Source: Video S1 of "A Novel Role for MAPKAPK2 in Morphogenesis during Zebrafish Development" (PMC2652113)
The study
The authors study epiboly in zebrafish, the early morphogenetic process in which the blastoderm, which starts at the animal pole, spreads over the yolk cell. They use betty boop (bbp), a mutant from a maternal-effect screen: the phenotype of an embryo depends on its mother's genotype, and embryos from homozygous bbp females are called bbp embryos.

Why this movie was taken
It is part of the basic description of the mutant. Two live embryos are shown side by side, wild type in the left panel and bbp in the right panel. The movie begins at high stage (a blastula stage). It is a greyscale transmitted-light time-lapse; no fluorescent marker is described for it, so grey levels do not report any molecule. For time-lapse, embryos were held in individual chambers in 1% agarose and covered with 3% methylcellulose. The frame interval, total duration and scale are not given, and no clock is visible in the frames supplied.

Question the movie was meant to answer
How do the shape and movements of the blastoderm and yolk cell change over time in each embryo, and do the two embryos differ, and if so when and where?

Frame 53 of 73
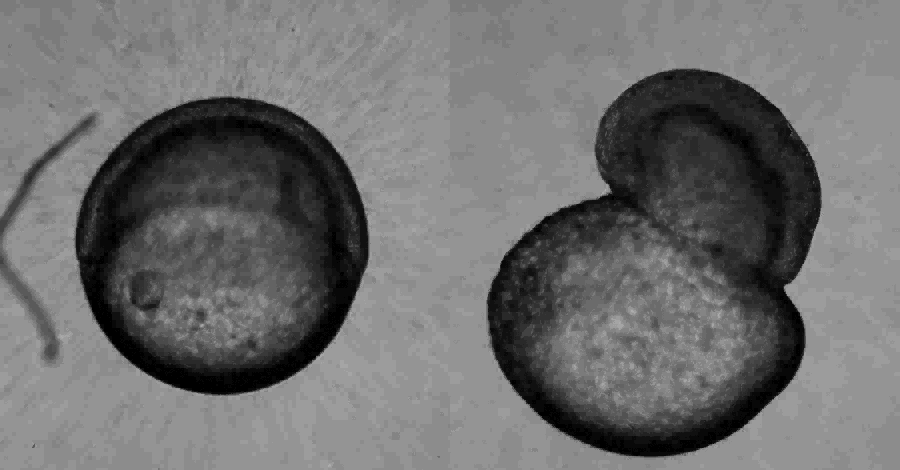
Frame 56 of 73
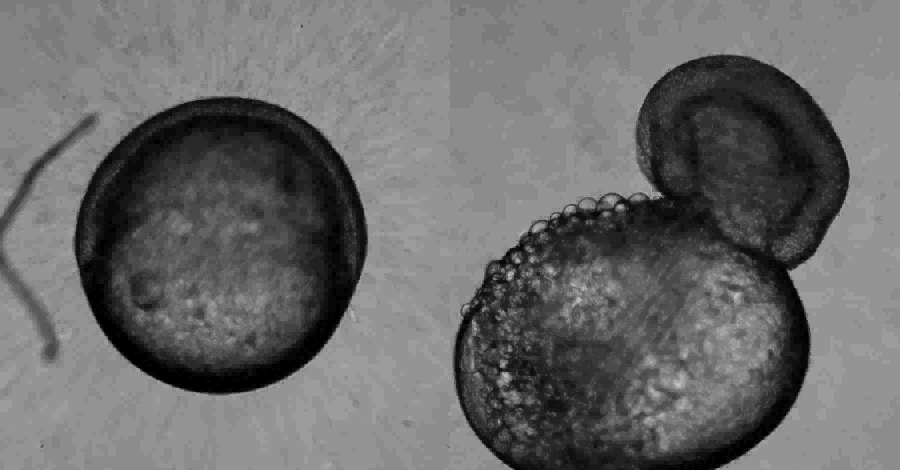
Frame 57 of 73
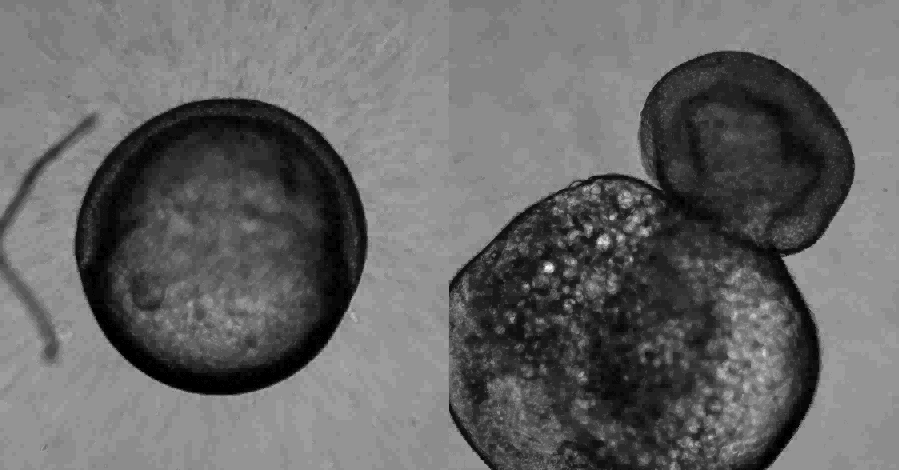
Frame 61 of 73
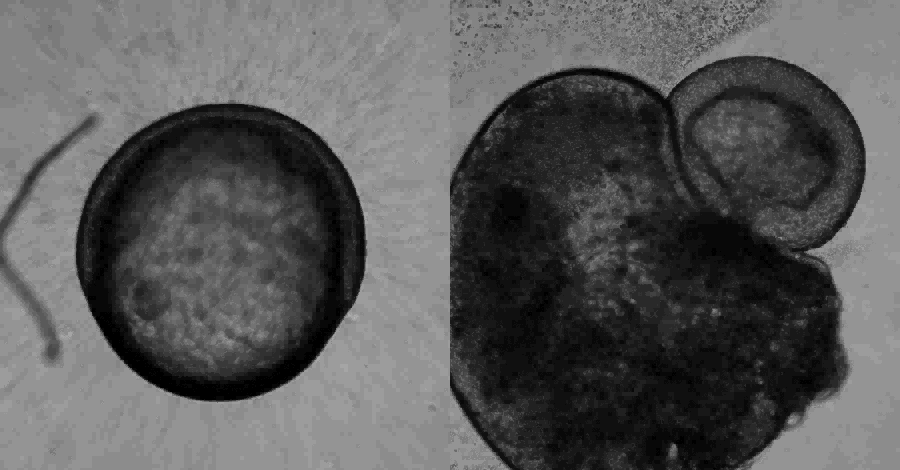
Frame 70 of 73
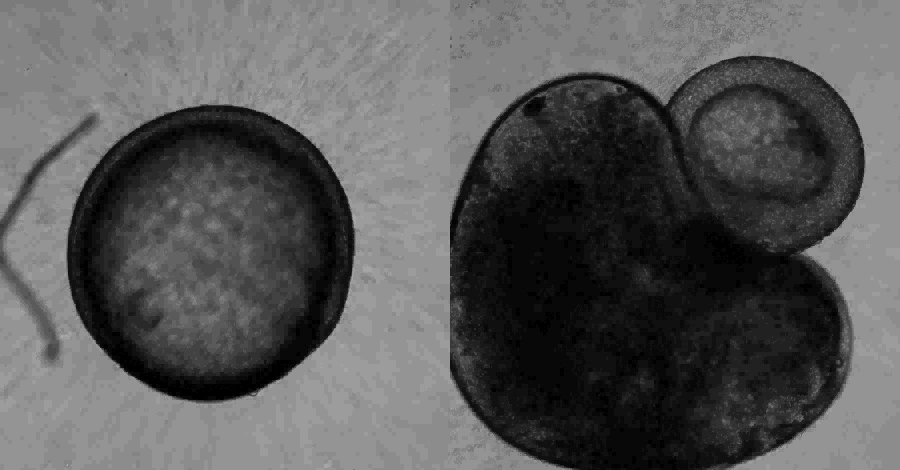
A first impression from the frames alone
The constriction may seal off a small yolk compartment that survives lysis. Frames show: at 52-53 the yolk dome inside the bbp blastoderm is continuous with the vegetal yolk. By about 57-60 the blastoderm shell closes around it. The vegetal yolk then turns almost black, while the core becomes paler, rounder and finely mottled, much like the intact wild-type yolk. Inference: if the core is yolk, a barrier must separate it from the lysed yolk. Marginal constriction would then have run almost to a cytokinesis-like separation, leaving the blastoderm fully closed around a reduced yolk. That would mean margin attachment and closure work, and what fails is where or when the ring tightens. Alternatives are a fluid-filled cavity, or a neck plugged by cells or precipitate rather than sealed by membrane.

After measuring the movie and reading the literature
Pinched-off embryo cap keeps core after yolk bursts
In one filmed mutant zebrafish embryo the cell cap squeezes off the top of the yolk and looks closed around it, leaving a translucent core while the rest of the yolk bursts and blackens; whether the core is sealed or alive is untested, and the paper already reports pinching-off and healing when bursting is prevented.

The tests that would settle this, namely dye retention, a membrane label across the neck, a yolk marker and survival, cannot be run on the movie. What follows concerns one bbp embryo.

The described sequence is there to see. The animal yolk inside the blastoderm is openly continuous with the vegetal yolk when the margin folds in at frames 52-57. The lobe blisters, breaks up and falls from 109 grey levels at frame 54 to 18 at 62 and 12.5 at 73. The core stays translucent, and the wild-type yolk beside it is almost constant, so exposure is not the cause. From frames 61-62 a dark rim looks complete around the core, with tissue between it and the debris.

Closure itself rests on the eye. My rim detector found 69 of 72 rays at frame 60, when debris still touches the core, and 72 of 72 at 62; a line through the neck dips by 13 levels at frame 60 and by only 6-11 at frames 62, 64, 68 and 73. Neither measure tells open from closed. Two of the first reader's clues also weaken: the shell pales along with the core, and the mottling is no stronger than in the shell.

The best explanation remains that the ring closes, or nearly closes, around a remnant of yolk. That the core is yolk, and that its dark wedge is the collapsed syncytial layer seen in other embryos, is inferred. A plugged neck or a fluid core is not excluded.

The phenocopy movie is mixed. In nine rupturing DNp38a embryos a pale cap is visible after rupture, unclearly in some. Of four enlarged, all show a core or ring at first, two look open toward the debris, and in all four the core becomes indistinct after some 15-105 minutes. Lasting survival is thus unsupported; the main movie covers only about 20 minutes after apparent closure.

The source paper already holds the main idea. In hypertonic Ringer's, where the yolk does not burst, the blastoderm 'pinched off from the vegetal yolk and healed', and Fig 3L shows a similar ball. The authors read the phenotype as precocious blastopore closure. Premature ring contraction with detachment is reported for nrz knockdown. What is left as new is small: apparent closure in one embryo that does burst. Fig 6B, an early constriction, was not viewed.

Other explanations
1. Narrow neck plugged by debris or cells, no membrane seal (0.35). For: black mass at the neck touching the core at 58-60; 2 of 4 S6 caps C-shaped. Against: by eye a shell-like band later lies between core and debris, not confirmed by profile. Not excluded.
2. Fluid-filled or lysed core (0.15). For: texture not diagnostic; core/shell ratio falls; S6 cores fade. Against: continuity with yolk before rupture; dark rim and wedge persist. Not excluded.
3. Tilted cup giving a false full ring (0.1). For: the ball rotates during 52-60; the rim detector already gave 69/72 at frame 60. Against: opaque lobe behind the core should darken it; outer edges stay fixed after 62 (x=862-863, top 55-57).
4. Display, exposure or repeated frames (below 0.02): wild-type yolk nearly constant, no duplicates.

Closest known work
Nearest, PMC2652113 (opened, the source): same mutant; pinch-off, healing and survival in hypertonic Ringer's without rupture. Left as new: apparent closure around a core in 1 embryo that did rupture.
PMC4632309 (opened, passages): nrz knockdown causes YSL calcium release, premature actomyosin ring contraction and detachment of all embryonic cells from the yolk sac; no retained yolk compartment in the passages read.
PMC8585776 (opened, passages): high-dose yolk rab5ab morphants constrict ahead of the EVL margin and burst at 50% epiboly (n=36); no sealed remnant in the passages read.
mtx2 morphants: similar but slower constriction, known only through; original not opened.

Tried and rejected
Rim count and neck-line profile as proof of closure: rejected, since frame 60 (open by eye) scores 69/72 and has a 13-level dip, as large as any later. Paling as evidence of yolk: rejected, the shell pales too. Mottling: not diagnostic. Background-normalised core brightness: unused, background shifts 132/123/132. Timing: matching Fig 2D' to frame 48 and D'' to 55 by eye gives about 1.7 min/frame, so about 20 min after apparent closure (approximate). S5 shows no rupture in the sampled frames.

